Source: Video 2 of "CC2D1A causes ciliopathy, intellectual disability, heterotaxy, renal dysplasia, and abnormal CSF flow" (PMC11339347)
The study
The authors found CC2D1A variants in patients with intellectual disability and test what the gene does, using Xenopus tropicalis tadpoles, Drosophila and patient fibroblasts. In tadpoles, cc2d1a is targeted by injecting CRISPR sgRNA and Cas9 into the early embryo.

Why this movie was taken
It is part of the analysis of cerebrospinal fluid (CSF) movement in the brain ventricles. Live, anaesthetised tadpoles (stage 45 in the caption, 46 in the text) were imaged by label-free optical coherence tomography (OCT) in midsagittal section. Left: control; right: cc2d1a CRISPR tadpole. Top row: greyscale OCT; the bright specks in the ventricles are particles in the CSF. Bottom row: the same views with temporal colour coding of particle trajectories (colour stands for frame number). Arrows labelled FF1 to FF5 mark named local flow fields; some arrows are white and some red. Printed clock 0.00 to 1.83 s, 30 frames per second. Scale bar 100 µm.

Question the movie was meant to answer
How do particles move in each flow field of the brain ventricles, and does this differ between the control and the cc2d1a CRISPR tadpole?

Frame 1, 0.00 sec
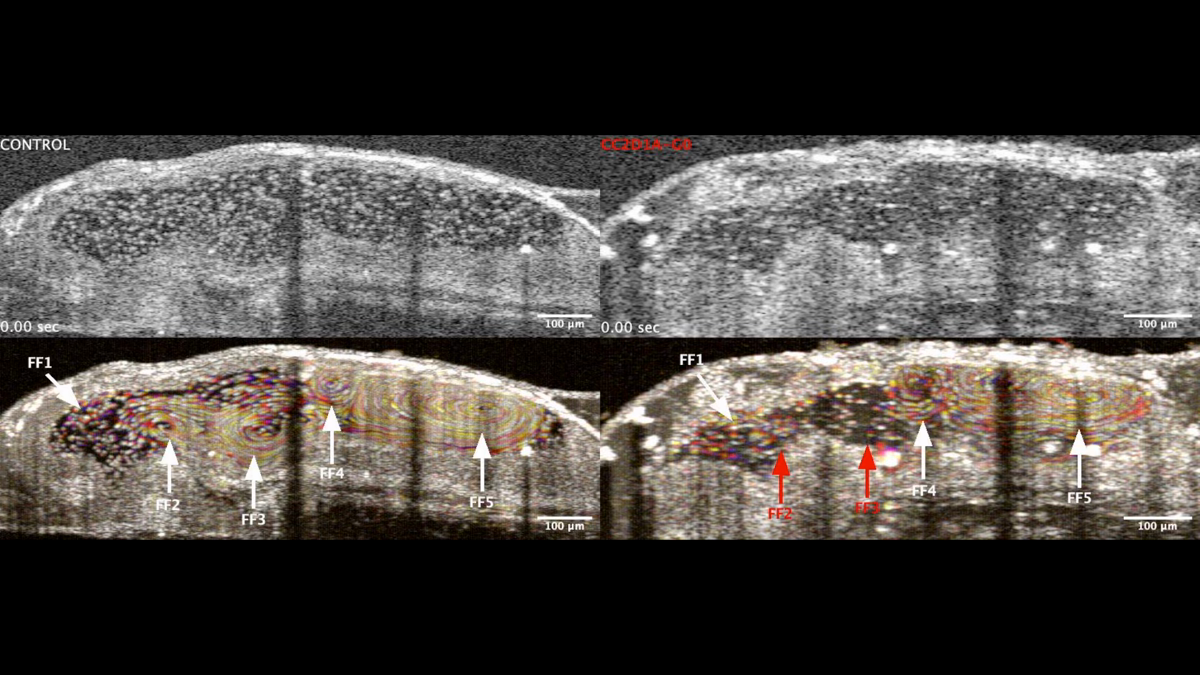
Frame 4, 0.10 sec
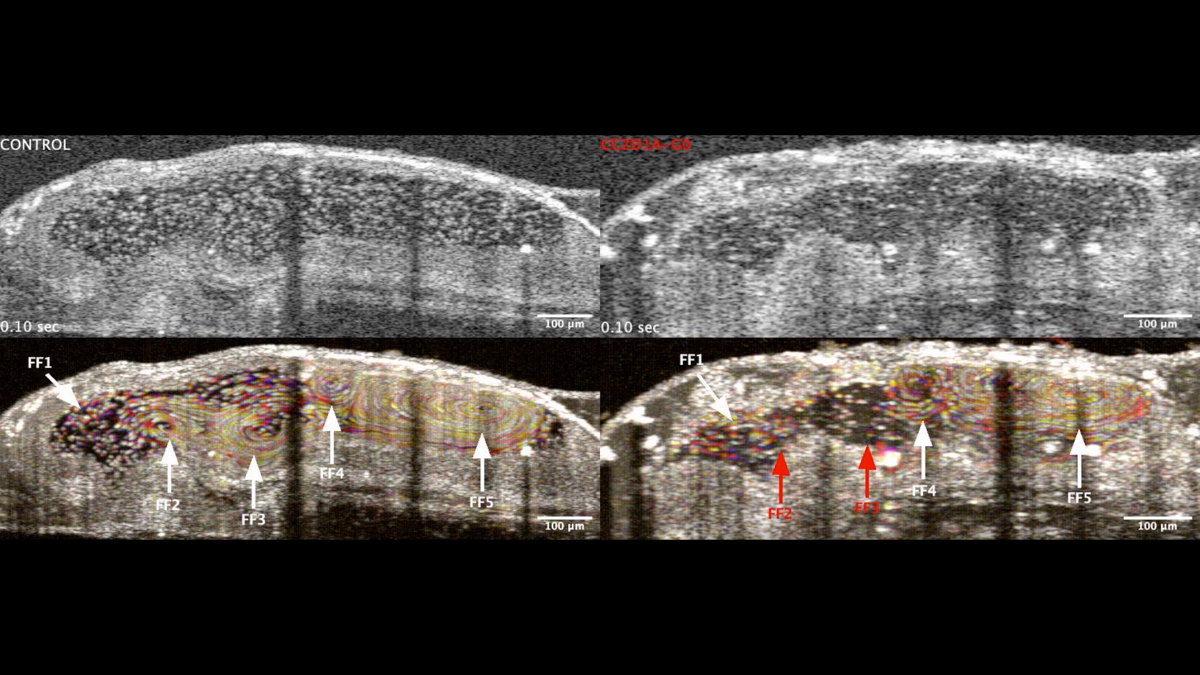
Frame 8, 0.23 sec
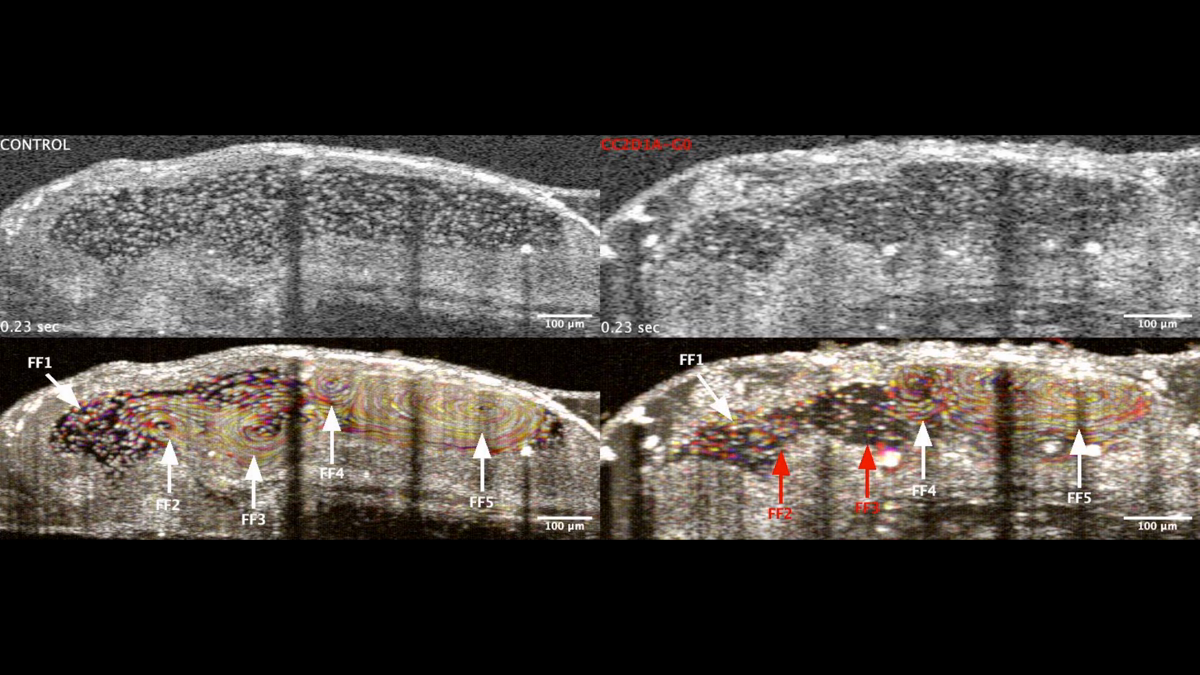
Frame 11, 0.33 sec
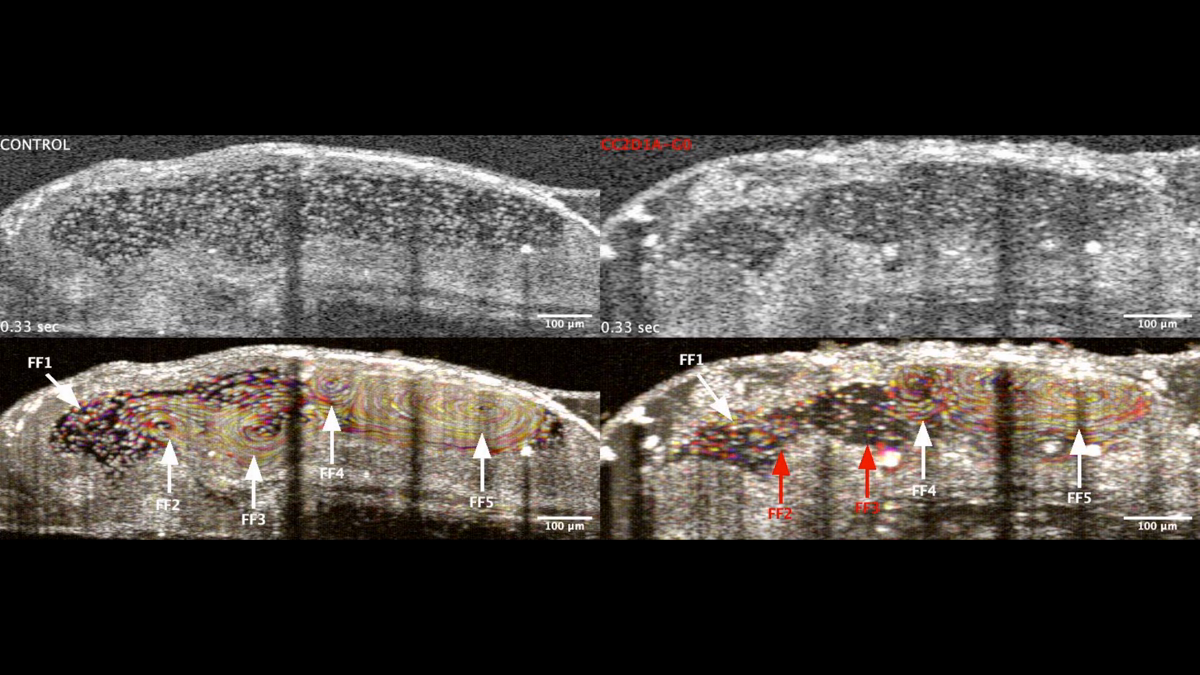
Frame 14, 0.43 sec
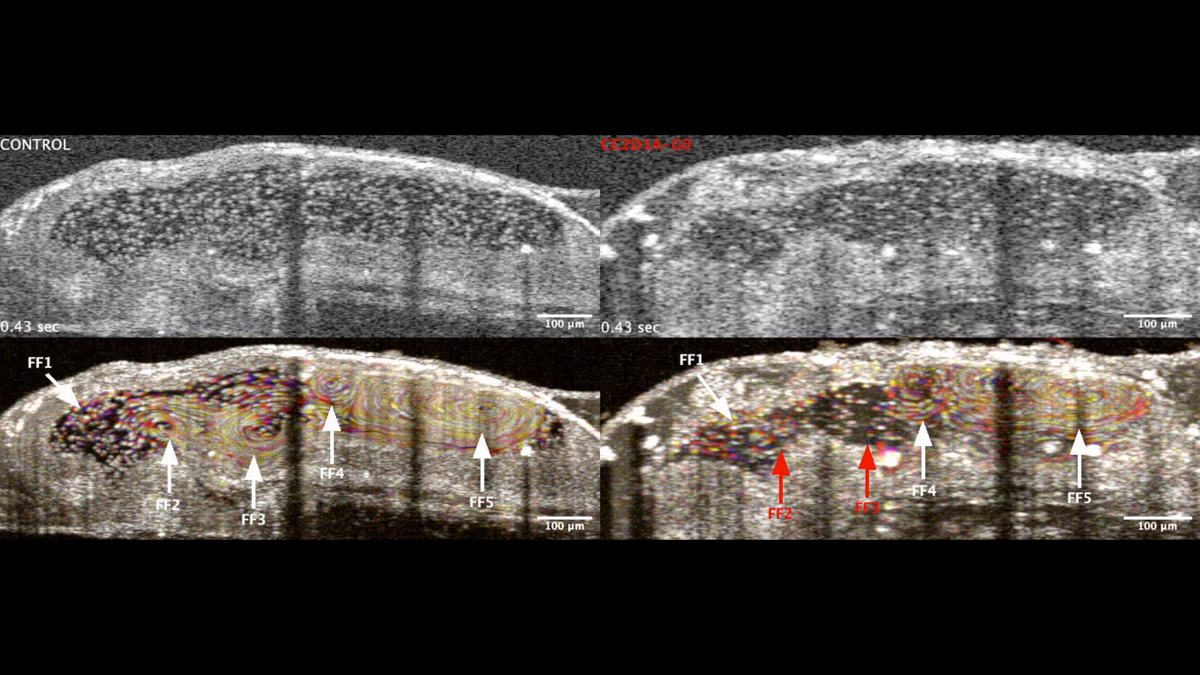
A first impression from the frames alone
FF3 is almost motionless beside a turning vortex, giving a sharp boundary between stirred and still CSF. Seen: FF3 particles drift no more than about 2 µm/s and leave isolated spots in the map, while control FF3 runs at about 130 µm/s along its floor. The lower limb of CRISPR FF4 runs headward toward it at about 45 µm/s, fading within about 70 µm. Established: viscous flow needs nearby continuous force and its influence fades with distance. Inference: almost all local drive at FF3 is lost, or opposing forces from disordered cilia cancel. Cancellation would leave fluctuating motion close to the wall, which simple absence of cilia would not.

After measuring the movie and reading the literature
Still fluid beside a working swirl
In the one cc2d1a-edited tadpole filmed, fluid in the middle of the midbrain ventricle hardly moves while the swirl beside it keeps turning, as expected for slow viscous flow wherever the net push from the walls is missing, but the film cannot say whether the cilia there are absent, weak or pushing against each other.

Three tests could not settle the cause. Cilia are not visible here, no paralysed-cilia film was available, and the near-floor fluctuation test is inconclusive. What follows concerns one edited and one control tadpole.

In the control, the midbrain swirl FF3 runs along its floor at a median of 126 µm/s by the printed clock. In the edited tadpole the FF3 core is still. Its speck pattern lasts 40 frames as well as solid brain does (0.74 and 0.76), while FF1, FF2 and FF4 beside it score -0.14, 0.44 and 0.14 and control FF3 -0.08. Core speed is about 1 µm/s or less. Two low windows shift by 4 to 7 µm/s and sparse places read higher, so I claim stillness for the core only. Speeds disagree about fivefold with the paper's plot and the scale bars differ; comparisons within a panel are safer.

FF4's headward limb fades gradually, from 46 to 3 µm/s over about 60 µm. The length is 20 µm, the same in both halves of the film; synthetic specks suggest a true value near 18 and exclude an abrupt stop. A slot model of this depth with no drive at FF3 gives 20.7 to 23.2 µm. The boundary therefore needs no special barrier or opposing force. This supports zero NET drive. It cannot tell absent, weak or immotile cilia from cancelling ones, nor fully exclude a gel: a linear fall to a no-slip edge would read 22 to 25 µm.

The first reader's discriminator was fluctuating motion near the floor. The band 16 to 28 µm above the floor does have the lowest persistence, 0.53, but its interval (0.14 to 0.79) overlaps the bands above. Motion below about 1.5 µm would be missed. I therefore withdraw my earlier statement that near-floor agitation is absent and give cancellation 14 per cent. Missing or weak cilia remain likeliest because the authors show sparse cilia in this region in other animals. Against total loss, some cilia remain there, editing is mosaic, and the mutant group's FF3 speed is halved and not zero.

The source paper already reports near-absent FF2 and FF3 flow with FF4 and FF5 kept. The nearest other paper, on crb2, has still FF1 to FF3 beside working FF4 and FF5. What remains new is the edge length and its ordinary physical explanation. The other movie shows epidermis. High-speed imaging of labelled cilia on the FF3 floor would decide the cause.

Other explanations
(a) Cilia beating in disorder with forces that cancel (about 14%). Predicts more fluctuation near the floor. The result is inconclusive: in the band 16-28 µm above the floor lag-40 persistence is the lowest, 0.53 (90% interval 0.14-0.79), against 0.69-0.76 in the four bands above, with overlapping intervals. The 4-16 µm band reads 0.91 but probably includes wall. Two low windows also shift most (4.1 and 6.7 µm/s). These lean slightly towards this rival. Sensitivity: added slow jitter is detectable from about 1.5-2.2 µm rms; frame-to-frame jitter does not change persistence at all but would lower frame-to-frame correlation from about 0.6 to 0.47 at 1.5 µm, and the real value is 0.70. So smaller motion cannot be seen. My earlier statement that near-floor agitation is absent was wrong: those rows included tissue.
(b) Trapped gel, debris or crowding (about 6%). Speck jitter equals tissue noise, so trapping is not excluded. An abrupt stop is excluded, but a linear fall to a no-slip edge gives a fading length of 22-25 µm, close to the data; the exponential fits better (squared error 13 against 40), on seven points.
(c) Off-plane circulation at FF3 (about 3%). Strong sideways flow through the filmed plane is excluded by specks staying in section; other planes were not filmed.
(d) Narrowed aqueduct as cause (about 3%). FF3 lies in an open space about 90 µm deep that meets FF4 directly; width was not measured.
(e) Display artefact (about 2%). FF1 and FF4 move in the same frames.

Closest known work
Nearest: PMC6470164 (opened, passages): crb2 CRISPR tadpoles lose FF1-3 with FF4-5 unchanged by the same OCT mapping. Same: still midbrain beside working FF4. Differs: gene, FF1 also lost, 78% had aqueduct stenosis; no edge length in the passages read. PMC11339347 (source, opened): reports this loss itself. PMC7731788 (opened, passages): paralysed cilia (c21orf59) lose circulation globally. PMC12344991 (opened, passages): zebrafish Stokes model, regional cilia paralysis and compartmentalised vortices. PMC6345627: could not be opened. Left as new: only the edge length and its agreement with a simple slot model, in one animal.

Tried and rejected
Rejected: frozen frames and drift; strong flow through the filmed plane; abrupt stop at the edge; colour map as independent evidence. Undecided: cancelling cilia, free against trapped specks, linear against exponential edge. Not trusted: absolute speeds. Withdrawn from my first version: absence of near-floor agitation, and the smooth tail as evidence against a gel.

